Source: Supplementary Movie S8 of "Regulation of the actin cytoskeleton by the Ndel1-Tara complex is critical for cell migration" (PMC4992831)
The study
The authors use cultured human SH-SY5Y cells to ask what two interacting proteins, Ndel1 and the actin-binding protein Tara (TRIOBP-1), do in cell movement and in the actin cytoskeleton, by overexpressing them, knocking them down with shRNA, or adding back shRNA-resistant versions.

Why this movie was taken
It is one of a set of live recordings, one per condition, used to follow individual filopodia from appearance to disappearance. Here the cells carry shRNA against Tara together with an RNAi-resistant Tara construct (Tara-resi), as a test of the specificity of the knockdown. The single greyscale channel is RFP-UtrCH, the actin-binding domain of utrophin, which marks F-actin. The authors count as filopodia thin (under 1 µm wide) UtrCH-positive protrusions reaching at least 0.75 µm from the leading edge. Spinning disc confocal, one frame every 10 s for 20 min (121 frames); one panel, no printed clock or scale bar.

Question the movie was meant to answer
How do F-actin and the filopodia at the cell edge behave over time in cells with Tara knocked down and resistant Tara added?

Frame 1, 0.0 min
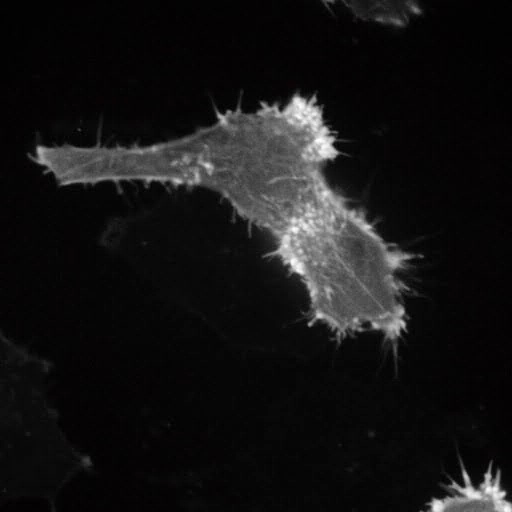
SH-SY5Y neuroblastoma cells move and probe their surroundings by remodelling cortical actin. At the edge, filaments polymerise with their growing ends toward the membrane, and where formins, Ena/VASP and fascin gather them into parallel bundles they push out filopodia. In other cells, a filopodium's length reflects the balance between tip assembly and retrograde flow, and its lifetime is often a minute or a few. Tara binds F-actin and is reported to prevent its depolymerisation [PMC7663296]. Here endogenous Tara is targeted by shRNA while resistant Tara is supplied, so normal filopodial behaviour would argue that knockdown defects come from Tara loss; one cell without its comparison conditions cannot settle that.

At the start the actin edge is already active but uneven. UtrCH marks dense, spiky F-actin clusters at one upper corner and around the far end of the body, where fine filopodia radiate, whereas the long process has smoother, actin-lined sides with sparse filopodia and a small tuft at its tip. A very dimly labelled neighbour fills the angle between the process and the lower body, so the body's inner flank faces another cell and not open substrate. Thin straight cables crossing the body are probably contractile bundles near the substrate, and the puncta at the waist may be dorsal ruffles, microspikes or endocytic actin. That punctate waist could also be a contact between two brightly labelled cells; a still frame cannot tell. Nor can it show which protrusions are growing or retracting.

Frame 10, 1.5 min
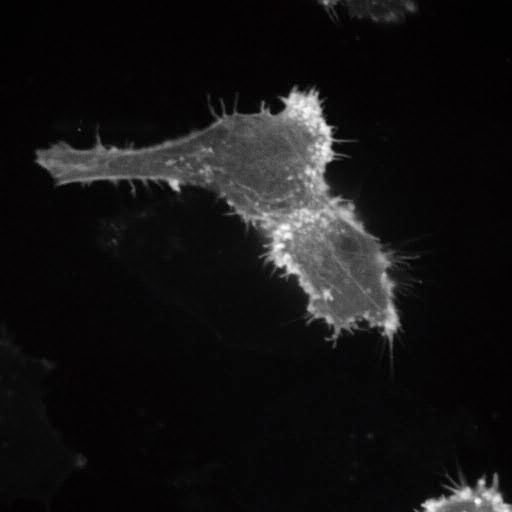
The cell edge is turning over its F-actin within tens of seconds, but different sites behave differently. On the smooth upper margin, where two filopodia stood, three slender ones now project, the extra one having appeared within about 40 s. The long filopodium at the far end stays extended throughout, so its assembly probably keeps pace with retrograde flow, or its tip is anchored. Along the outer flank of the lower body, by contrast, a bright F-actin bulge swells by about 0.5 min and then subsides, more like a brief ruffle or actin-filled bleb than a filopodium.

The dense corner cluster has spread down the adjoining edge toward the waist. There, scattered puncta have condensed into a band, with curved cables beside it and a sharper notch at one side. This strengthens the reading of two cells in contact, with actin probably remodelling at their interface, although a contractile fold in one cell remains possible.

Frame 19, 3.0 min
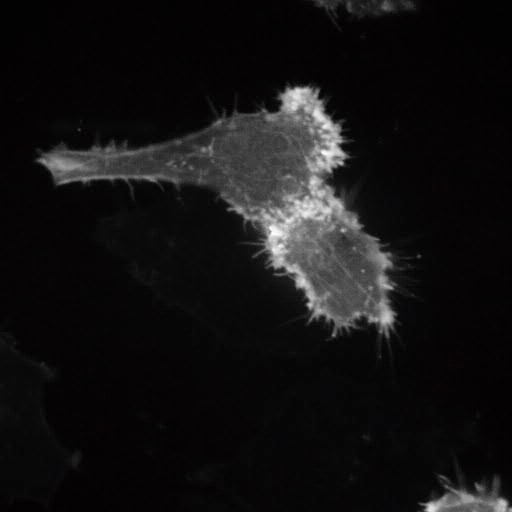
Actin assembly now pushes part of the cell edge outward as a broad front. Between the upper corner and the waist, the UtrCH-rich margin bulges forward over the whole interval. Its two straight filopodia, already present at the start of the movie, persist for about another minute, then only short spikes remain by 3.0 min, so they stood for at least 2.5 min. The advancing cortex has probably engulfed their bases, though retraction would look similar.

At the outer notch of the waist, a fan of filopodia extends from about 2.0 min and is sharp until about 2.8 min, when its strands blur but still project. They have probably swung out of the focal plane, so their lifetime cannot be read here. On the opposite side, a long filopodium grows out over the neighbouring cell from about 1.8 min and remains. The long filopodium at the far end has now shortened and dimmed, so its earlier stability was temporary.

The process tip narrows to a point with concave sides and brighter internal F-actin, suggesting that contractile tension is rising against an anchored tip. The small bulge on the process's lower side disappears around 2.3 min.

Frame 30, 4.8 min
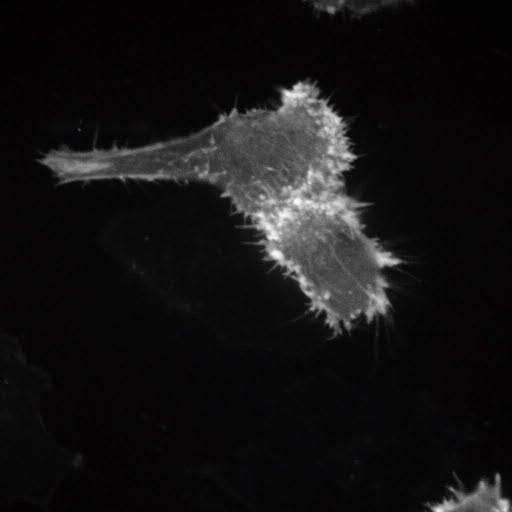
Actin-driven protrusion has now moved to the outer notch at the waist. Just below the notch, where the earlier fan of filopodia had faded, an F-actin-rich shelf pushes outward from about 3.7 to 4.2 min. It partly fills the gap and ends as a tapered spike at 4.8 min. Arp2/3-type branched assembly, with some filaments bundling at the front, would produce this sequence, though the movie does not identify the nucleator. The adjoining upper edge meanwhile advances modestly and becomes spikier.

Inside the upper body, puncta near the waist give way to short oblique streaks, perhaps dorsal folds or small bundles pulled toward the band. The band persists, still compatible with a cell contact.

Filopodial lifetimes remain mixed. One on the smooth upper margin and one on the inner side of the waist appear to last the full 1.8 min, whereas those beneath the process shorten. On the outer flank of the lower body, F-actin gathers late into a wedge bearing filopodia. The process tip stays narrow, so its presumed tension has not visibly released.

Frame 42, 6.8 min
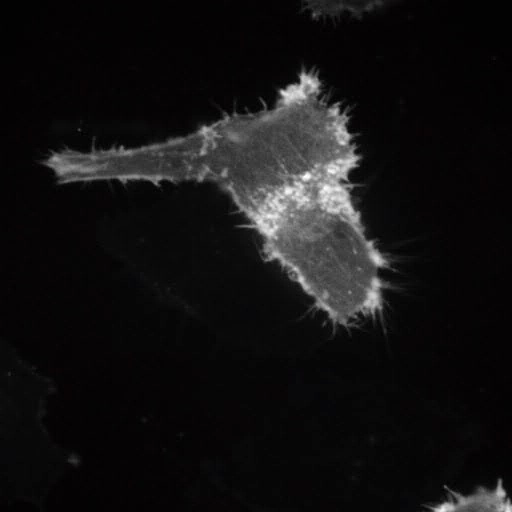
The waist is becoming the main site of F-actin accumulation as parts of the free edge withdraw. Its narrow band broadens into a wide belt of dense puncta by about 6.2 min, while the actin-rich margin above the outer notch thins and the upper corner is left as a narrow tuft. Straight cables in the upper body now run into the belt, as expected if contractile bundles pull on a cell contact, though small dorsal ruffles or a fold in one cell could also concentrate actin there.

The spike on the outer shelf is short-lived: it bends by 5.2 min and is gone by about 5.5 min, leaving a smoother flank. The wedge on the lower body's outer flank also draws back, although its fine filopodia persist. Meanwhile, the smooth upper margin gains several separate filopodia from about 5.8 min, so initiation continues locally. Late F-actin loops on the lower body's inner flank may be curled ruffles or macropinocytic cups; no uptake is visible.

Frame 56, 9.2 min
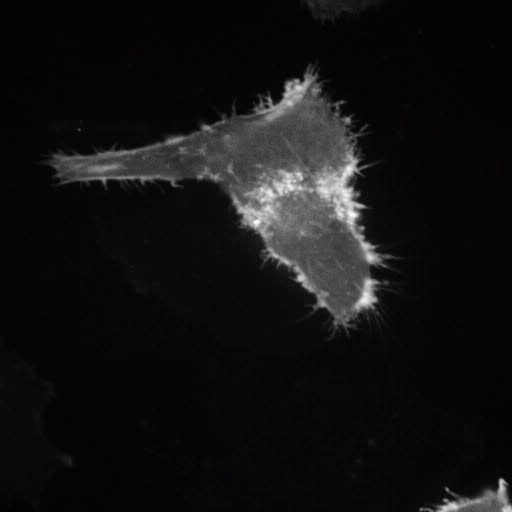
The waist belt is losing F-actin from its lower-body side, so it is a turning-over actin zone rather than a fixed structure. Dense and broad until about 7.7 min, it then clears from below while its upper border moves little, leaving a thin arch with brighter flanks. Local disassembly or a shifting cell overlap could do this. Most straight cables above it fade while the arch persists, which weakens my suggestion that their pull sustains the belt, although bundles near the substrate could also be leaving the focal plane. The outer notch has largely filled in, so one folded cell remains as plausible as two in contact.

The upper corner stays a rounded tuft until about 8.0 min, then sharpens to a point. An actin-rich cable now lines the concave margin beside it, probably carrying tension to an adhesion at the corner. Short filopodia cluster on that margin from about 8.8 min.

The last long filopodium on the inner waist shortens from about 7.8 min and is gone by about 8.5 min, having stood for more than 4 min. The inner-flank loops give way to fine filopodia, and new short ones line the process's underside, so filopodia keep turning over at very different rates.

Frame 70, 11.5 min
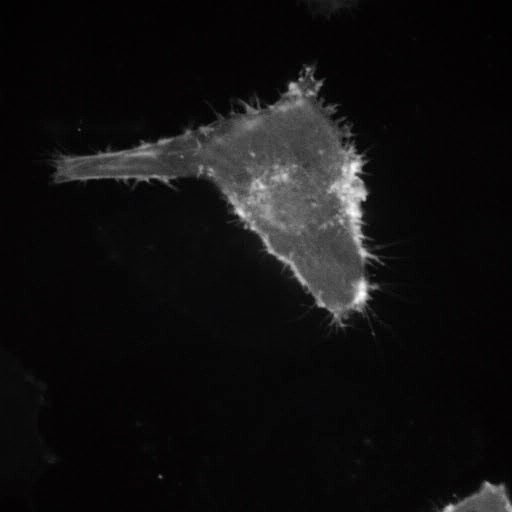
The F-actin belt across the waist is breaking up, which now favours one cell over my earlier two-cell contact. From about 10.0 min its arch fragments and its middle dims, and by 11.2 to 11.5 min sparse puncta loosely ring a rounded central zone while the body's outline runs almost straight past the old notch. A thicker cell body carrying dorsal microvilli or small ruffles would look like this, though overlapping cells are not excluded. Bleaching alone cannot explain the loss, because the outer flank stays bright and gathers into a broad, ruffle-like bulge by 11.5 min.

Along the upper margin, the cable fades as filopodia lengthen and curve, most clearly around 10.0 to 10.3 min; several remain, spread along the edge. The lower body's inner flank, which faces the dim neighbouring cell, instead loses its long filopodia by about 10.3 min and keeps an actin rim with only short spikes. The upper corner becomes a ragged, narrow tuft, probably an adhesion remnant as the main cortex withdraws.

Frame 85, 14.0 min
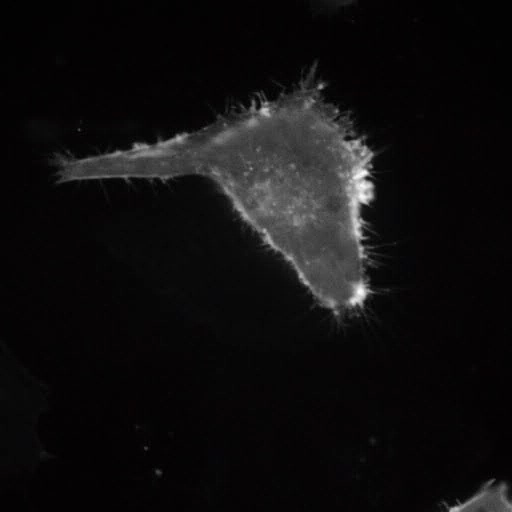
The F-actin in view is now concentrated at the cell's edges. The central puncta scatter and dim, mostly between about 12.3 and 13.2 min, and their ring becomes a loose field. No contact line remains across the body, further favouring one cell with dorsal microvilli or small ruffles over two in contact. The dim neighbour's margin has also blurred since the early frames, so the focal plane has probably risen and part of the internal dimming may be a change of depth. The outer flank nevertheless stays bright.

That flank keeps ruffling: a curled, actin-rich projection stands out at 12.7 min, is gone by 13.2 min, and a rounded lobe occupies the region by 14.0 min. Branched assembly with repeated folding back probably drives this, with little net advance.

Filopodia multiply along the upper margin toward the corner, whose ragged tuft resolves into spiky protrusions. The inner flank grows a short fringe, clearest around 12.7 to 13.2 min, which dims but is still present at 14.0 min. The long filopodia on the lower outer flank persist, perhaps because their tips adhere. The process's central cable fades and its shaft tapers slightly, while a new slender filopodium extends from its underside by 14.0 min.

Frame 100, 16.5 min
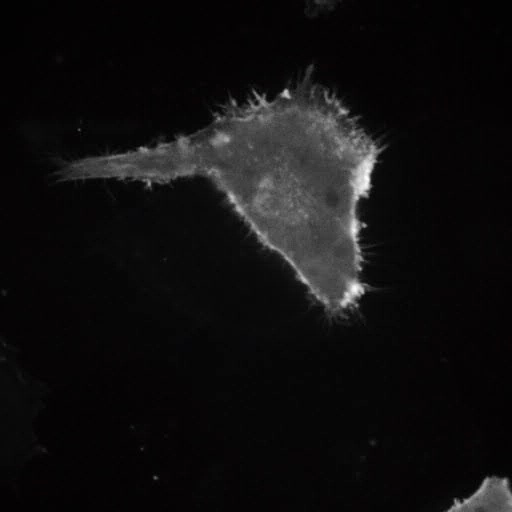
The cell keeps recycling cortical F-actin at its edges while its lower end draws in slightly. On the outer flank, the UtrCH-rich ruffle bulges by 14.8 min, turns spiky, then compacts by 16.5 min into a dense band nearer the shoulder, while the edge below becomes concave. Repeated branched assembly, folding back and contraction could produce this cycle.

Just inside this flank, a round UtrCH-poor spot darkens and persists. It is most likely a nucleolus: in this study's control and knockdown cells, UtrCH faintly fills an oval nucleus and leaves out similar dark spots, one of them the same size as this. Its emergence fits a focal plane rising into the cell body, so fading of structures near the substrate is not all disassembly.

Along the upper margin, short-lived curled ruffles near 14.8 min give way to separate spikes. Some are thick or wedge-shaped by 16.0 min, suggesting bundles joined by membrane folds and not only simple filopodia. Beneath the lower end, many long filopodia shorten or fade, but a row of straight ones persists on the flank beside it, so adhesion of their tips remains possible. A faint veil beneath the process base, clearest around 15.3 to 15.7 min, soon vanishes. Longitudinal cables become visible again toward the tapered process tip, consistent with renewed tension there.

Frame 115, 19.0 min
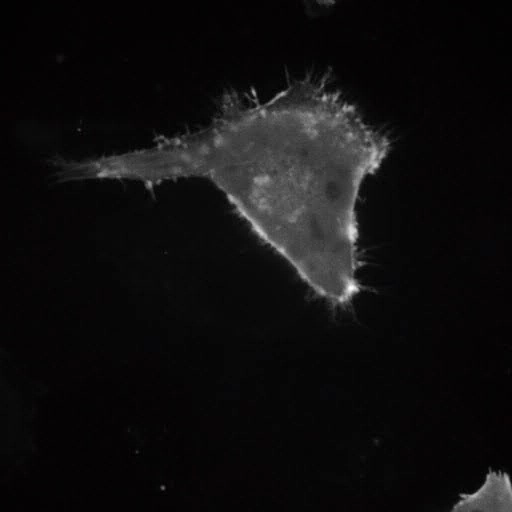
The upper margin is switching between folding back and spreading. A curled F-actin ruffle forms near its crest by 17.0 min, loops over by 17.3 to 17.7 min and is gone by 18.2 min. A thin, UtrCH-poor veil with spikes then spreads there, and a straight cable borders it by 19.0 min. Branched assembly probably drives both, with adhesion deciding whether the sheet spreads or curls. Closer to the process, a lacy tuft of fine protrusions appears from about 18.2 min.

The dense band on the outer flank thins from below and gathers at the shoulder, then breaks into spikes and dims by 19.0 min, leaving a smoother concave edge. The lower end withdraws slightly while filopodia remain around it, some perhaps retraction fibres. At the process tip, the broader shaft now ends short of several fine strands, suggesting that cytoplasm is retracting from still-attached points, although a thin tip near the substrate would also fade as the focal plane rises.

Central F-actin patches brighten modestly. The round UtrCH-poor spot persists, and a fainter, elongated one emerges lower in the body from about 17 min, as expected if a nucleus with two nucleoli is coming into focus.

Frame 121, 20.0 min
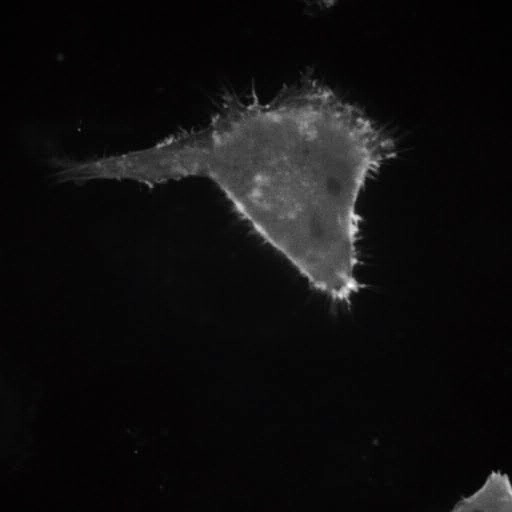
Filopodia are forming again along the outer flank as the cell's F-actin moves from ruffles into finer protrusions. The smooth, UtrCH-rich patch midway down this edge sprouts spikes from about 19.5 min, and short filopodia line much of the flank by 20.0 min. The remaining actin at the shoulder also separates into slender, radiating filopodia. Bundling of ruffle filaments or new initiation could explain this.

On the upper margin, the straight cable bordering the veil bows inward by 19.7 to 19.8 min and is then largely lost, while a thick filopodium stays upright beside it. Loss of tension or disassembly is likely. Nearer the process, the lacy tuft opens into straight filopodia. The spike beneath the process swings and shortens, while strands at its tip persist.

Across the 20 minutes, filopodia arise, retract and re-form, some within a minute, others lasting longer, while actin redistributes and the body changes shape. This active turnover is compatible with restored Tara function, but rescue needs lifetimes from knockdown and control cells.

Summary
SH-SY5Y cells shape their edge by balancing actin assembly, bundling, disassembly and probably contraction. In this cell, UtrCH-marked filopodia formed, shortened and re-formed throughout, but local actin programmes differed. Dense F-actin at the upper corner spread along the adjoining edge, which bulged outward by 3.0 min. From about 3.7 min a shelf advanced below the outer waist notch. A punctate belt filled the waist by 6.2 min, cleared from below by 9.2 min and fragmented by 11.5 min, while the two-lobed body became a single, roughly triangular one. This favours one cell over two in contact, without proving it. From 11.5 to 16.5 min the outer flank ruffled and compacted into a dense band, while the inner flank, which faces a dimly labelled neighbour, kept an actin rim with only a short, faint fringe. The upper margin then alternated between curled ruffles, a veil and spikes. By 20.0 min short filopodia lined the outer flank, and the process had tapered to fine strands. The focal plane probably rose during the recording, because the neighbour's margin blurred and likely nucleoli came into view, so part of the fading inside the cell and at the process tip may be a change of depth. Branched assembly and tension are inferred; only F-actin was labelled.

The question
With Tara knocked down and Tara-resi added, the edge keeps a dynamic F-actin cortex. Filopodia turn over unevenly. A pair on the outer edge between the upper corner and the waist, present at the start, was lost by about 3.0 min. On the inner waist, one filopodium stood from about 1.8 to 5.7 min and a second from about 4.0 to 8.5 min. The fan at the outer notch probably left focus near 3.0 min, so its lifetime is unknown. Initiation continued late: spikes arose from ruffle-rich edges on the upper margin by 16.5 min and on the outer flank from 19.5 min. A second bright cell at the field's edge began with long filopodia and had mostly short ones by 10 min. The movie answers the descriptive question clearly for this cell, apart from crowded or out-of-focus filopodia. It answers the specificity test only in part: active turnover is compatible with rescue, but that needs lifetimes from many control and knockdown cells, measured only while filopodia stay in focus; the nucleus also comes into view late in the control recording and grows clearer in the knockdown one.

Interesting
1. The inner flank loses its long filopodia after about 10 min, while the upper margin stays filopodia-rich. The inner flank borders a dim neighbour, so cell contact may suppress protrusion there; contractile cortex is an alternative. The asymmetry is clear, the cause a guess. A membrane label in every cell would show whether contact matters, and imaging myosin II while activating or inhibiting RhoA locally would test contraction.

2. The waist belt disperses as two lobes merge into one outline. It could be dorsal ruffles on a reshaping cell, a dissolving overlap between cells, or partly a different optical section through the cell. I moderately favour one reshaping cell. A membrane and nuclear label with z-stacks would decide.

3. A round UtrCH-poor spot sits inside the outer flank from about 13.5 min, and a fainter, elongated one emerges lower in the body from about 17 min. They are most likely nucleoli, because nuclei in the control and Tara-knockdown recordings show similar dark spots; vacuoles are less likely. An earlier dark area near the same flank, visible until about 7 min, may be the same structure, but it could not be followed between. A DNA stain with a nucleolar marker would settle it.

